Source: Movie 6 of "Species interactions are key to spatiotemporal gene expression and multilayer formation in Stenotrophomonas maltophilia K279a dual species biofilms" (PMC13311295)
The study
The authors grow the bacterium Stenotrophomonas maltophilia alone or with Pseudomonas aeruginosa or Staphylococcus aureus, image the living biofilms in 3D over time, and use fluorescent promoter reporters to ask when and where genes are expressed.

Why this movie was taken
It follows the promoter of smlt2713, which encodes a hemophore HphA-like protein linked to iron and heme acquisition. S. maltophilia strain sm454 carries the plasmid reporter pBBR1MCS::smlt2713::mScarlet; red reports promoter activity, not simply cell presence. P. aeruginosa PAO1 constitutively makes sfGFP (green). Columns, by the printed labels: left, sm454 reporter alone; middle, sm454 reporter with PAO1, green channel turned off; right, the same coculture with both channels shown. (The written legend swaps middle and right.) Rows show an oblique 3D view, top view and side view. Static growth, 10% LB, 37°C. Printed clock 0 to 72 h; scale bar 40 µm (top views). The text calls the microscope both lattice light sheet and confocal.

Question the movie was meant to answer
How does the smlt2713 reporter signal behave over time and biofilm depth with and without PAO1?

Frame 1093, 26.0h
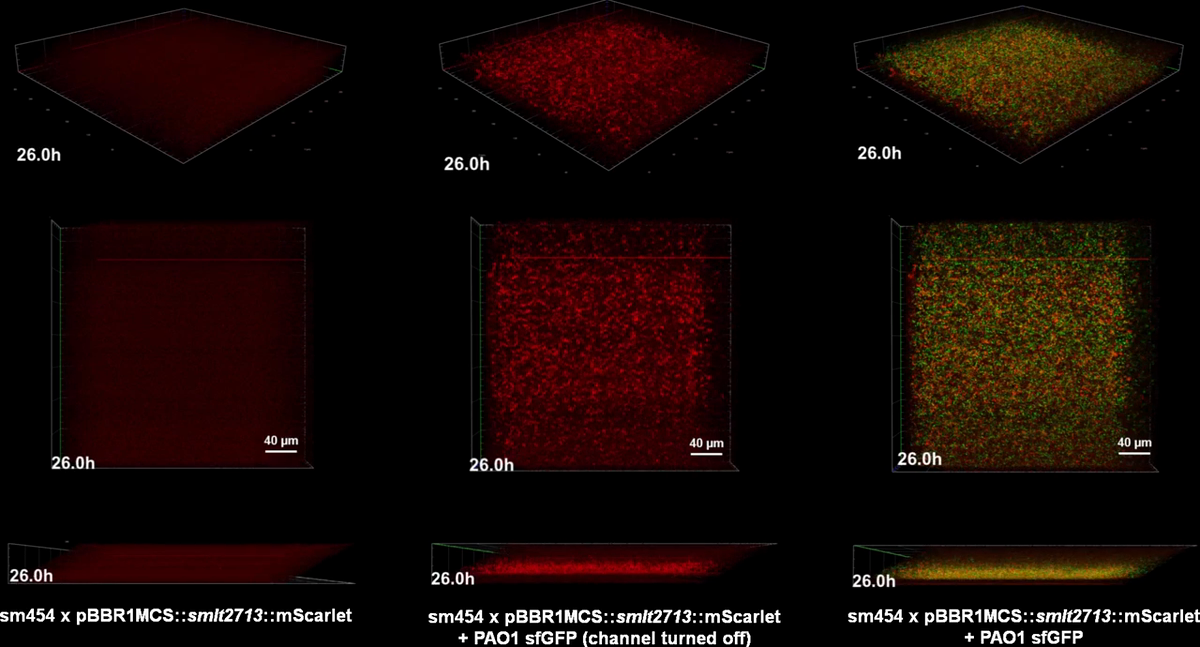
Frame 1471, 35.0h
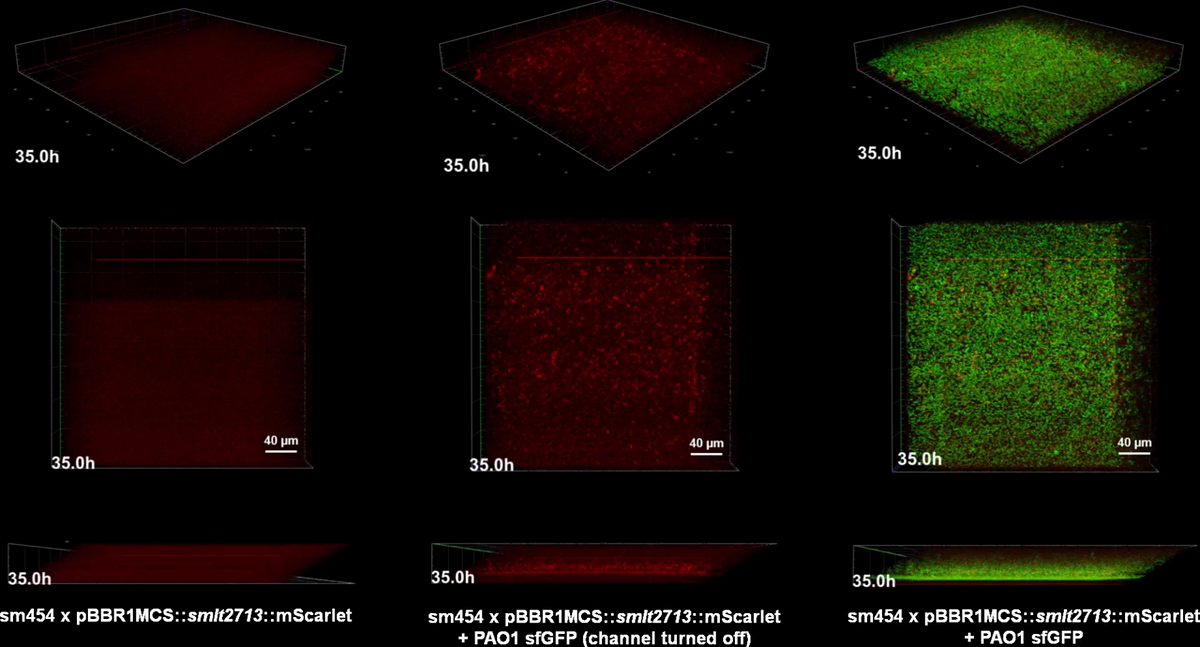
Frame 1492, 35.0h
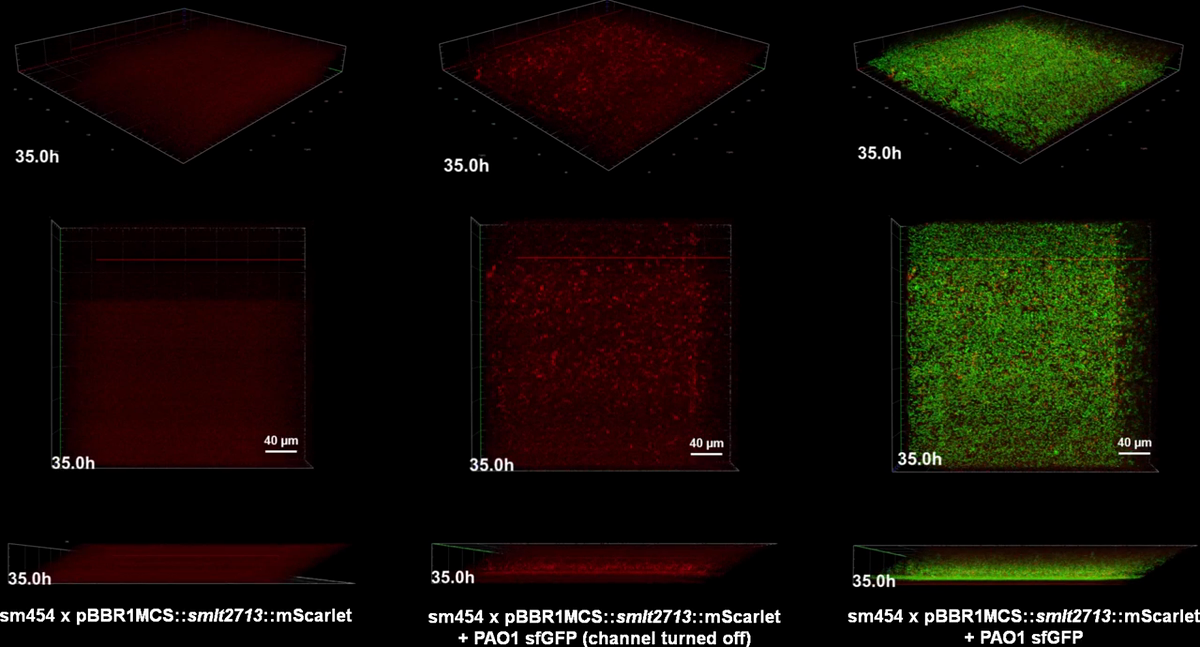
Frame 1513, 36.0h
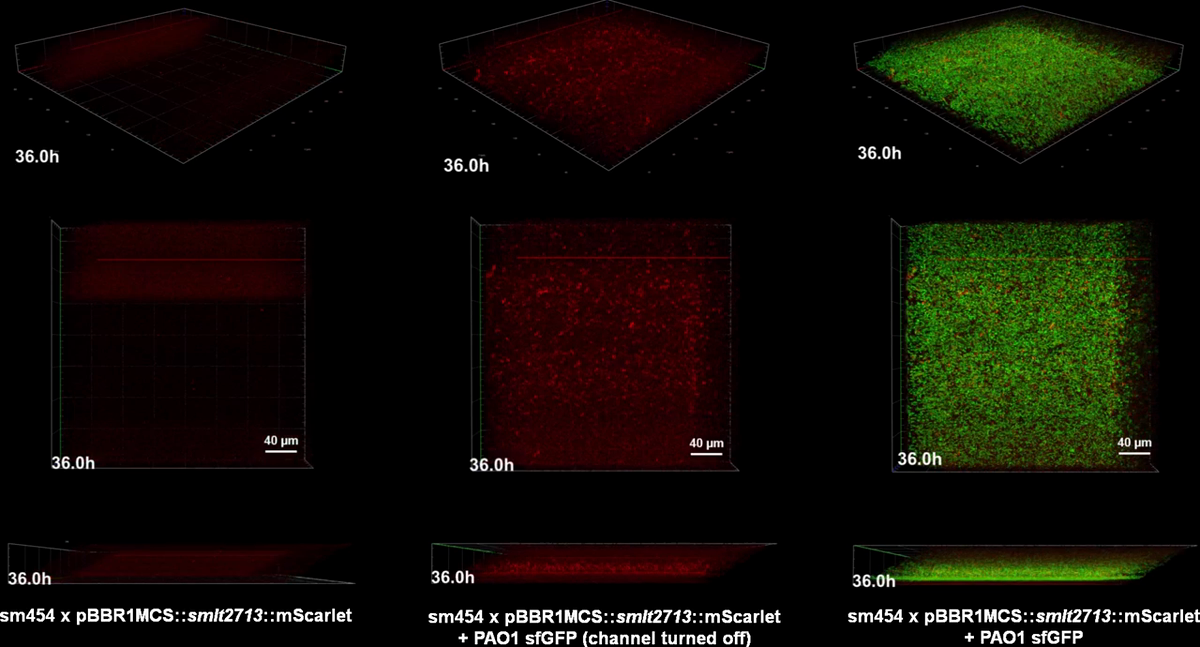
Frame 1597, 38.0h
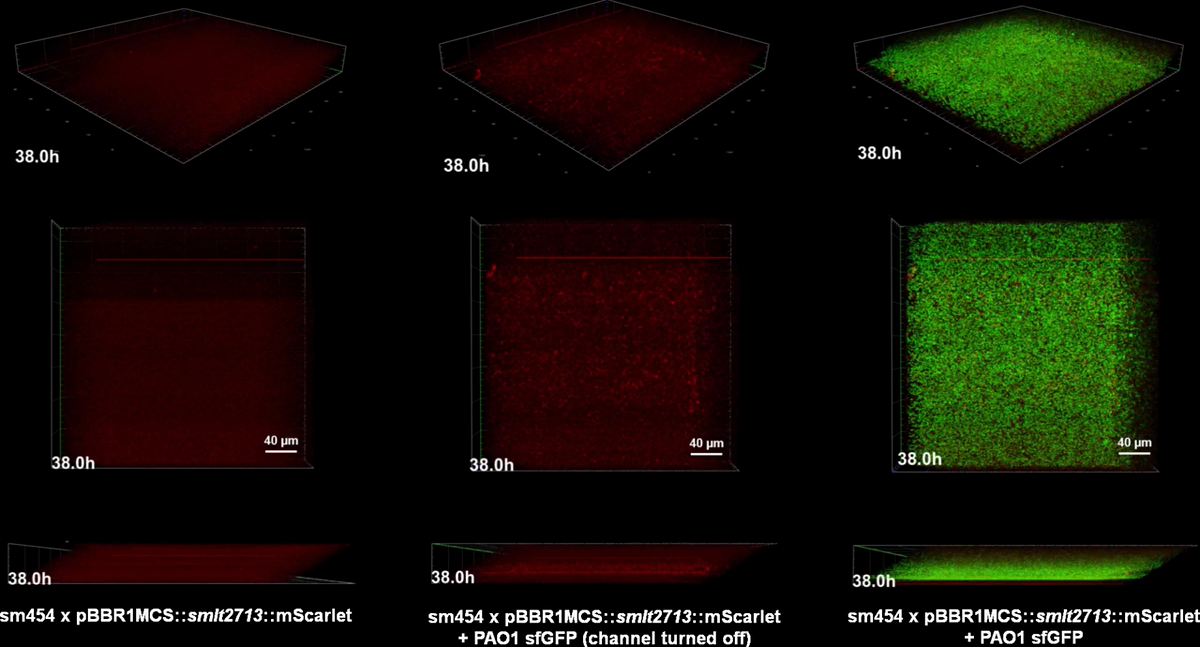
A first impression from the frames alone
A new PAO1 sheet appears beneath the reporter layer, suggesting the community is undercut or its layers invert. Seen: at 20.5-28.5 h a rim rich in reporter signal borders one side of the coculture where PAO1 is sparse. From 30.5 h PAO1 fills that border to a sharp edge, and reporter foci instead stand out at the opposite margin. The side view shows a thin bright PAO1 sheet at the very base, below the densest reporter signal. Inference: because the volume is skewed, opposite margins probably sample different heights, so the switch fits PAO1 taking over the lowest level while expressing S. maltophilia is left above. PAO1 could spread along the surface under its neighbours and lift or displace them. Axial drift that brings an existing basal layer into the volume is a serious alternative and would also exaggerate the speed of the surge.

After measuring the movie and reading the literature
Pseudomonas basal sheet appears; undercutting not shown
In this one mixed film, a thin Pseudomonas sheet lights up along the bottom between about 28.5 and 31 hours, but the partner's reporter signal stays at the bottom too, so nothing shows that one species slid beneath or lifted the other.

First, what could not be tested: there is no constitutive label for S. maltophilia, no raw stack, no bead calibration, no PAO1-alone film past 24 h, and only one sm454 coculture. The pattern test below was run in that film alone, and the paper's Fig. S8 was not opened.

A basal P. aeruginosa sheet does appear. In the side view, green in the lowest film rows doubles between 28.5 and 31 h (75 to 159) while green just above is flat. The left border of the top view, which probably samples the lowest level of the skewed volume, fills with green over the same time.

The undercutting story is not supported. It predicts that reporter signal leaves the base or moves up. Instead a basal red maximum stays through the surge, the red centroid moves slightly down, and the basal share of red rises at 28-29 h. Red then fades at all depths, as Fig. 10A also shows. The right-margin red is not new. Two measurements lean the other way: rim red falls by about 32% against 20% centrally, and the mid-depth red peak rises one pixel. Undercutting is unlikely, not excluded.

Drift is a weak explanation for this film: the base and dark rows beneath it were already in view and both lower edges shift by under about a pixel. It is less easily dismissed in mmc11, where red rises with green, and mmc12 has an axial shift hours before its surge.

At the rim, the green pattern becomes repeatable between half-hours: about 0.2-0.3 to 28.5 h, 0.44 at 29 h, 0.85 by 30.5 h, without displacement. The 29 h pattern predicts the 30 h one at 0.59. From 29 h, then, the sheet mostly brightens where it is. Between 28.5 and 29.5 h the match is only 0.37, so cells may have arrived then. Normalised spot counts rise less than brightness, so growth, attachment and brighter protein remain unseparated; the cause is untested.

A basal green rise is seen in 2 of 2 other PAO1 cocultures, both with K279a, at about 22-28 h. PAO1 alone has its basal sheet from the start.

The paper quantifies both species to 24 h at most and says S. maltophilia holds the base. The nearest opened paper, PMC10714729, already reports PAO1 dominating by 72 h, mainly above. What remains is a modest extension: the timing and basal restriction of a P. aeruginosa gain in one film. It is mainly a caution against carrying the 24 h layering forward.

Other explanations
1) Undercutting, lifting or inversion (about 12%). For: fast basal arrival; rim red falls about 32% against 20% centrally; mid red peak up one pixel. Against: basal red persists, red centroid not raised, pattern from 29 h brightens at fixed positions. Silent S. maltophilia is invisible.
2) Axial drift or focus (about 10%). For: sub-pixel sawtooth; base jumps in mmc8, axial shift in mmc12 at 21-23 h; red rises with green in mmc11. Against: base and dark rows below were already in view; edges move under about 1 pixel at 28-30 h; rise takes 2 h and lasts.
3) Display scaling or green hiding red in rendering (about 8%). For: blended top view. Against: upper green does not step.
4) Other or shared-run event across wells (about 5%). Not testable; unknown whether mmc12 and mmc13 were one run.
Sub-versions of local filling, not separated: sfGFP brightening as oxygen returns (for: rim mean rises about 2-2.5-fold while normalised spots rise about 1.3-1.5-fold; GFP needs oxygen, abstract of PMC10623331; against: counts also rise, no oxygen data); attachment from above (for: sparse rim before; against: upper green falls only a few percent); growth at the base (against: fixed-threshold rim count more than triples in 0.5 h, too fast for division alone).

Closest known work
Nearest opened: PMC10714729 (passages only), same group, K279a + PAO1 confocal at 24, 48, 72 h: PAO1 76%, 70%, 93% of cells, mainly in upper layers, K279a forming the bottom layer; PAO1 also forms a strong bottom layer with S. aureus. Same: late PAO1 dominance and its ability to form a basal layer. Left as new: the timing (about 2 h, near 29 h) and basal restriction of a PAO1 gain, in one sm454 film. PMC13311295 (source, opened): early PAO1 at the base, then K279a basal dominance to 24 h. Not opened, abstracts only: PMC5233685 and PMC4584994 (P. aeruginosa suppresses S. maltophilia in mixed biofilm); PMC10623331 (GFP-type reporters need oxygen). Seven searches (37-39 returned six result lists used here) found no undercutting report; limited to open-access titles and abstracts.

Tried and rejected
First side-view crop of mmc8 and mmc11 missed the base and was redone. Fixed-threshold rim counts overstate new cells, so contrast-normalised counts were added. Drift and lifting were tested by lower edges and red centroid. Green bleed-through as the source of basal red is unlikely: red there declines while green grows. The monoculture column shows only background and stripes, so it cannot act as a depth control. Red pattern correlation was measured only in the overlay. Not done: mmc9 and mmc10 measurement, Fig. S8, pattern test in mmc12; no tool calls remained.

